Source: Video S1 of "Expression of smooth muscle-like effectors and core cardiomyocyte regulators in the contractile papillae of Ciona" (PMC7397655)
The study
The authors examine gene expression and live behaviour of the axial columnar cells (ACCs) of the tunicate Ciona robusta. The papillae are three anterior organs that regulate larval settlement and metamorphosis. Four ACCs lie at the centre of each papilla, each with a finger-like apical protrusion extending through the tunic.

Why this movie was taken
To watch the ACCs live around the time of settlement. One attached larva, about 21 h after fertilization, was electroporated with CryBG>CD4::GFP; green marks ACCs (CD4::GFP is a membrane-targeted reporter). Green fluorescence is overlaid on transmitted light in a single panel. Labelling is mosaic: the right dorsal papilla (upper, pointing left) is labelled; the left dorsal papilla (lower, pointing down) is treated as unlabelled. There are 16 frames; the clock runs 00:00 to 00:30, read as hours:minutes from the minute timepoints in the matching figure, so about 2 min per frame. No scale bar is given.

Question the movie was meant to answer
Do the ACCs and the papillae change in shape or position around settlement, and if so how, when and over what time?

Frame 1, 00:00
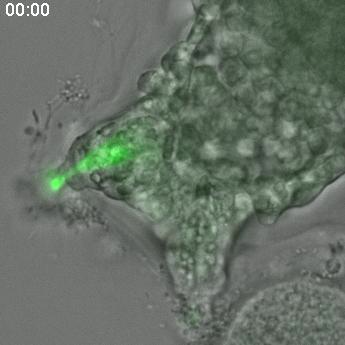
The papillae are the organs by which a swimming *Ciona* larva attaches and starts becoming a sessile juvenile. In ascidian larvae generally, each is an epidermal cone containing sensory neurons, adhesive-secreting collocytes and, along its axis, four ACCs spanning from base to tip. Neuronal activity and adhesion there are known to precede tail regression and metamorphosis. The ACCs' own job is less clear: a sensory or mechanical role, or both, would fit their long axial shape and exposed tips. CryBG>CD4::GFP outlines their membranes, so this movie can test whether ACCs and papillae change shape or position around settlement, and which leads.

At the start, the larva is already attached but both dorsal papillae are still fully extended from the trunk. In the right one, the labelled ACC bodies lie bundled deep in the cone, taper to a thin neck at its apex, and end in a bright knob beyond the epidermis, matching the finger-like protrusion through the tunic. The overlapping membranes keep me from counting cells. The left papilla, also elongated, has only faint signal, so it reports organ shape rather than ACC shape. Particles cling around both tips, probably caught on secreted adhesive. No retraction is evident yet, though one frame cannot show whether movement has begun.

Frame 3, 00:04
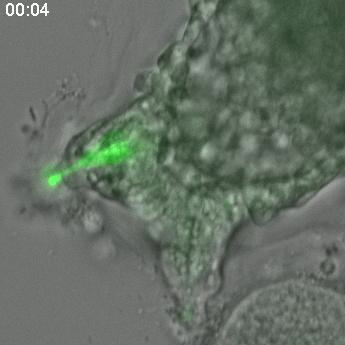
The ACCs have hardly changed in their first minutes on view, and both papillae remain extended. At 00:02 the labelled bundle looks much as before. By 00:04 its broad part lies slightly deeper in the right papilla, and the stretch leading to the apical knob is longer, thinner and more evenly tapered. The knob still projects beyond the epidermis; most of its movement is shared drift with the clinging particles, with at most a few percent of the cell length left over as inward movement. The cells' tip-to-base length is unchanged or marginally greater, so this is not shortening. Cell bodies may have slid slightly deeper while the neck stretched, but focus has softened by 00:04 and could produce the same look.

Neither papilla has clearly shortened, so attachment alone has not brought immediate retraction. Rounded cells inside the trunk appear rearranged, probably mesenchyme moving in the body cavity, but the focus change prevents tracking them individually.

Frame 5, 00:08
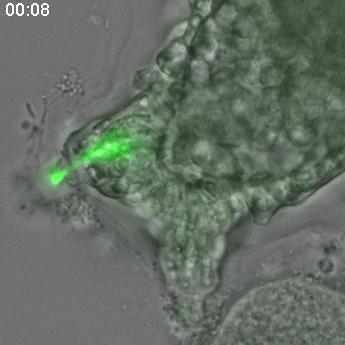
The ACC tips are beginning to move inward, while the cell bodies hold their place. Between 00:06 and 00:08 the knob lies slightly closer to the epidermal tip, measured against the particles around it, and looks drawn out along the cell axis. Since 00:00 the shift adds up to roughly a twentieth of the cells' tip-to-base length. That could be the protrusion starting to withdraw, perhaps as its hold on tunic or adhesive loosens, but the shift is small and needs to persist. The labelled bundle keeps much the same depth in the cone as at 00:04 and is broad again close to the papilla's apex, so the thin, tapered look at 00:04 was probably partly focus.

Neither papilla has clearly shortened, so attachment has not yet led to organ-scale retraction. Inside the trunk, the cell outlines differ in every frame, including a large lobed profile seen only at 00:06. Motile mesenchyme probably contributes, though changing focus may account for much of it.

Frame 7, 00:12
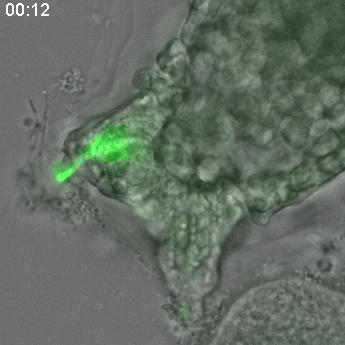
The labelled ACCs now appear to be shortening from the apical end. The knob's inward shift, tentative at 00:08, persists through 00:10 and 00:12: the knob moves closer to the papilla's apex and away from the particles outside it, which barely move. As it moves, the rounded knob becomes a narrower rod with a fainter second prong, perhaps the separate tips of two ACCs. Meanwhile the cell bodies stay at about the same depth but form a shorter, broader bundle. Shortening with widening is what contracting columnar cells of constant volume would show, so actomyosin contraction is plausible, although tilt or defocus could contribute to the widening.

Both papillae keep their length and outline, so the ACC tips are moving before any clear organ retraction. That order fits ACCs pulling on the papilla but does not prove it. In the trunk, rounded cells have changed again, consistent with mesenchyme moving through the body cavity or shifting in and out of focus.

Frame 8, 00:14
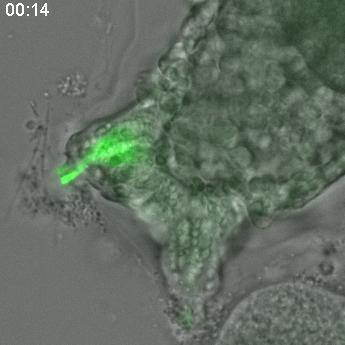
The ACC tips continue to withdraw at about the pace of the last few minutes. Much of their displacement since 00:12 is shared by the particles outside the tunic and by both papillae, so it is drift; the remainder, about 3% of the cell length, continues inward toward the apex of the right papilla. Since 00:00 the tips have moved in by roughly an eighth of the tip-to-base length. The protrusion is now a straight, blunt rod with the fainter second prong still beside it, which supports the idea of two neighbouring ACC tips. A straight rod would suit a process held under tension between the cell bodies and its outer end, but tension cannot be seen directly.

The cell bodies have not shortened further: the bundle keeps its breadth, and its deeper part is if anything more extended and sharply outlined. A dark oval within the label, probably an unlabelled nucleus, has become clearer, suggesting a focus shift, so the widening noted at 00:12 remains weak evidence for contraction. Both papillae stay extended, so organ retraction still has not followed the tip movement.

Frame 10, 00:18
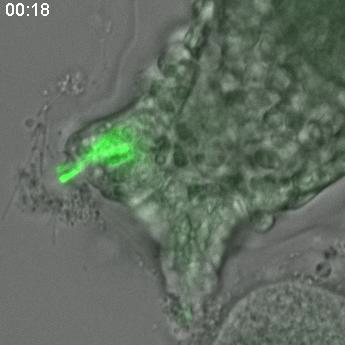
The ACCs have paused: neither their tips nor their bases move measurably between 00:14 and 00:18, so the cells hold the shortened length reached by 00:12, about a tenth less than at 00:06. Both apical prongs keep their place relative to the epidermal tip and outside particles. Within the right papilla, the labelled bundle changes from a diffuse fan to a body with blunt, sharply outlined prongs deep in the cone, probably the margins of individual cells. Because the inner limit of the label stays at the same depth, this is best read as cell outlines coming into focus rather than cells pulling up their bases. Such a hold could mean that a contraction is being sustained, or simply that the tips met resistance; the membrane label cannot separate these.

Both papillae remain extended, so the partial withdrawal of the ACC tips has lasted several minutes without clear organ retraction. Trunk cells change in every frame, consistent with mesenchyme moving, but the focus shift prevents following them individually.

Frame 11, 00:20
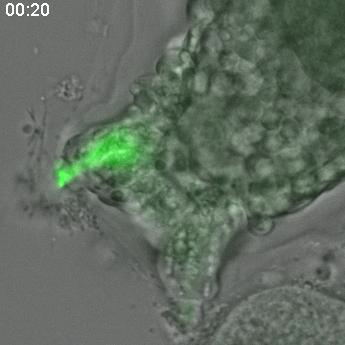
The ACCs look longer again at their basal ends: the labelled cell bodies reach deeper into the right papilla as a broad, diffuse fan, and the sharply outlined prongs are gone. Because the bundle lost its crisp outlines within the same 2 min, the plane of focus has probably moved, and the extra depth may be out-of-focus label rather than cells lengthening. The apical protrusion still projects beyond the epidermis. Its two prongs now blend into one short wedge, but most of its shift is shared by the outside particles, so this interval adds no clear tip withdrawal.

The right papilla remains extended. In the left one, the faint apical signal lies slightly nearer the trunk although its surroundings drift the other way, and a thin straight edge now crosses the papilla's end, which looks blunter. That might be the start of retraction, but refocusing could produce it, so it needs to persist. Trunk cells again appear rearranged and cannot be tracked individually.

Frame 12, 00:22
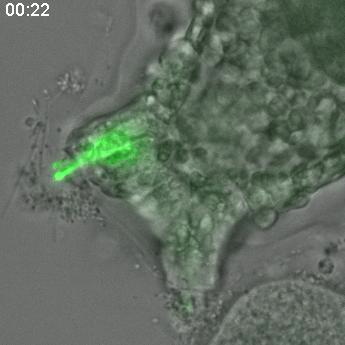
The right papilla's ACC tips have moved back out. The short wedge at 00:20 resolves again into one long, straight prong and a fainter neighbour, and their ends lie farther from the papilla's apex than at 00:18, undoing a third to a half of the earlier withdrawal. The particles outside do not move out with them, so drift does not explain it, although the sudden refocus since 00:20 may exaggerate it. If real, the ACCs lengthen as well as shorten; other work reports that these cells can extend and contract (PMC10962819). A bright line now runs unbroken from the longer prong into the cell bodies, probably the membrane of a single ACC or of two touching ones: a continuous path along which a pull could be transmitted, though no force is visible.

The right papilla remains extended. The left one is beginning to retract: compared with 00:18, both its epidermal end, now nearly flat, and its faint apical signal sit slightly nearer the trunk after allowing for drift, so the hint at 00:20 has persisted. The trunk cells have rearranged again, but refocusing prevents tracking.

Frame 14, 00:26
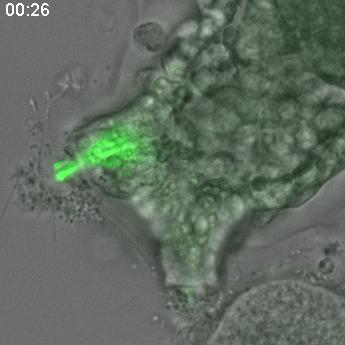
The ACCs may have resumed a very slight apical withdrawal. In the right papilla both prongs still project beyond the epidermis, but the longer one ends marginally closer to the apex while the nearby particle mass holds its place, so the two tips are now blunter and more nearly level. The shift is small enough to be refocusing. The bright line I traced into the cell bodies has faded at the neck, most simply because that stretch left focus, not because cells separated. The bundle itself shows no clear shortening.

The left papilla's retraction is a little more convincing: its flattened end steps toward the trunk through 00:24 and 00:26 without matching drift of its surroundings, and the faint apical signal follows slightly. If this continues, the organ is beginning to shorten gradually, but its own ACCs are too faint to show whether they pull it.

Outside the epidermis, a cell that looks angular at 00:24 is round and displaced by 00:26, probably a motile tunic cell.

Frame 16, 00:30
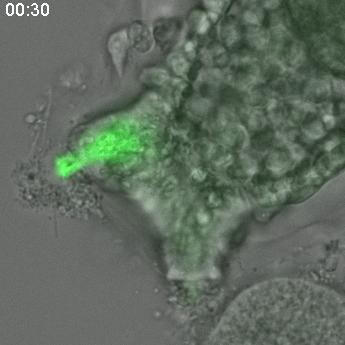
The left papilla continues to shorten slowly: its flat epidermal end, now with a clear, thickened-looking rim, moves farther toward the trunk from 00:26 through 00:28 to 00:30, and only about half of that shift is shared by its surroundings. The outer limit of its faint apical signal moves inward by a similar small amount, so the epidermis and whatever carries the signal, probably weakly labelled ACC protrusions, seem to retreat together. Neither leads detectably at this signal strength.

In the right papilla, the ACC tips gain at most marginal further withdrawal. The prongs close into one blunt knob, and the neck to the cell bodies is visible again, supporting my view that it had only left focus. Neither bundle nor organ clearly shortens.

Over 30 min, then, the labelled ACC tips withdraw by about a tenth of the cell length, not smoothly but with a partial return at 00:22, and the other papilla begins a modest, later retraction. The label has also brightened steadily, probably as reporter accumulates, which makes the bundle look broader. This order allows ACC pulling but cannot establish it.

Beside the trunk, a teardrop-shaped cell joins rounded ones, probably crawling through the tunic.

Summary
The papillae hold the settling larva, and their ACCs run from deep in each cone to a protrusion beyond the epidermis, so shortening could draw tip and organ inward. At 00:00 both dorsal papillae of the already attached larva are extended. In the right one, CD4::GFP marks an ACC bundle, a thin neck and an apical knob. The knob moves inward from about 00:04 to 00:14, by roughly an eighth of the cells' tip-to-base length, and holds to 00:18. It is partly out again at 00:22, then settles inward, for a net withdrawal of about a tenth by 00:30. The cells measure about a tenth shorter from 00:12 to 00:18, but not at the end, because the label then also reaches deeper. That label brightens about 1.6-fold while background stays level, probably reporter accumulating, so the broader bundle at 00:30 is not good evidence of contraction.

The left papilla's change is plainer. Between about 00:20 and 00:30 its end flattens and retreats by roughly an eighth of the cone's length, and its faint apical signal moves inward by a similar or slightly greater distance, beyond drift. The force source is unseen; actomyosin is a guess.

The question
The movie answers partly. A papilla does retract after attachment: the left organ shortens modestly over roughly 8 to 10 min, clearest comparing 00:18, 00:22 and 00:30. Other work places papilla retraction in the adhesion period (PMC7578030) and treats it as a sign of metamorphosis (PMC12176390). The left apical signal, possibly weakly labelled ACC protrusions, moves with the epidermis, so neither leads detectably. The right ACCs do change: tips withdraw (00:06 to 00:14), partly return (00:22) and settle inward (00:30), consistent with reversible contraction but partly confounded by focus. The right organ does not clearly shorten. Coupled ACC contraction and papilla retraction is thus plausible, but the well-labelled and clearly retracting papillae differ, so the movie cannot show that ACCs drive it. Attachment itself precedes the first frame, so its delay to retraction is unknown.

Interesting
1. The right protrusion resolves into two prongs by 00:12, clearest at 00:18 and 00:22. They may be tips of separate ACCs that can move independently. I am fairly confident of two structures, less that they are two cells, although in the study's calcium movie the labelled bundle also ends in separate, splayed tips. Multicolour mosaic labelling with fast confocal stacks would test this and show whether the outward return at 00:22 is real.

2. The left papilla retracts while its right neighbour barely does. Each organ may be triggered or anchored separately, perhaps by local contact or adhesive. The difference is clear here, but this is one larva. Imaging all three papillae with calcium and myosin reporters, then ablating ACCs or inhibiting myosin in one papilla, would test local control and ACC force.

3. By 00:30 a teardrop-shaped cell and rounded neighbours lie outside the trunk epidermis, where only a blurred profile was visible at 00:22. They may be mesenchyme-derived tunic cells crawling as metamorphosis begins; mobile tunic cells that change shape are described at later stages (PMC7578030). Larval test cells are another possibility. I am moderately confident of motility, not of origin, since focus could reveal resident cells. Mesenchyme labelling and volumetric tracking before and after attachment would test it.

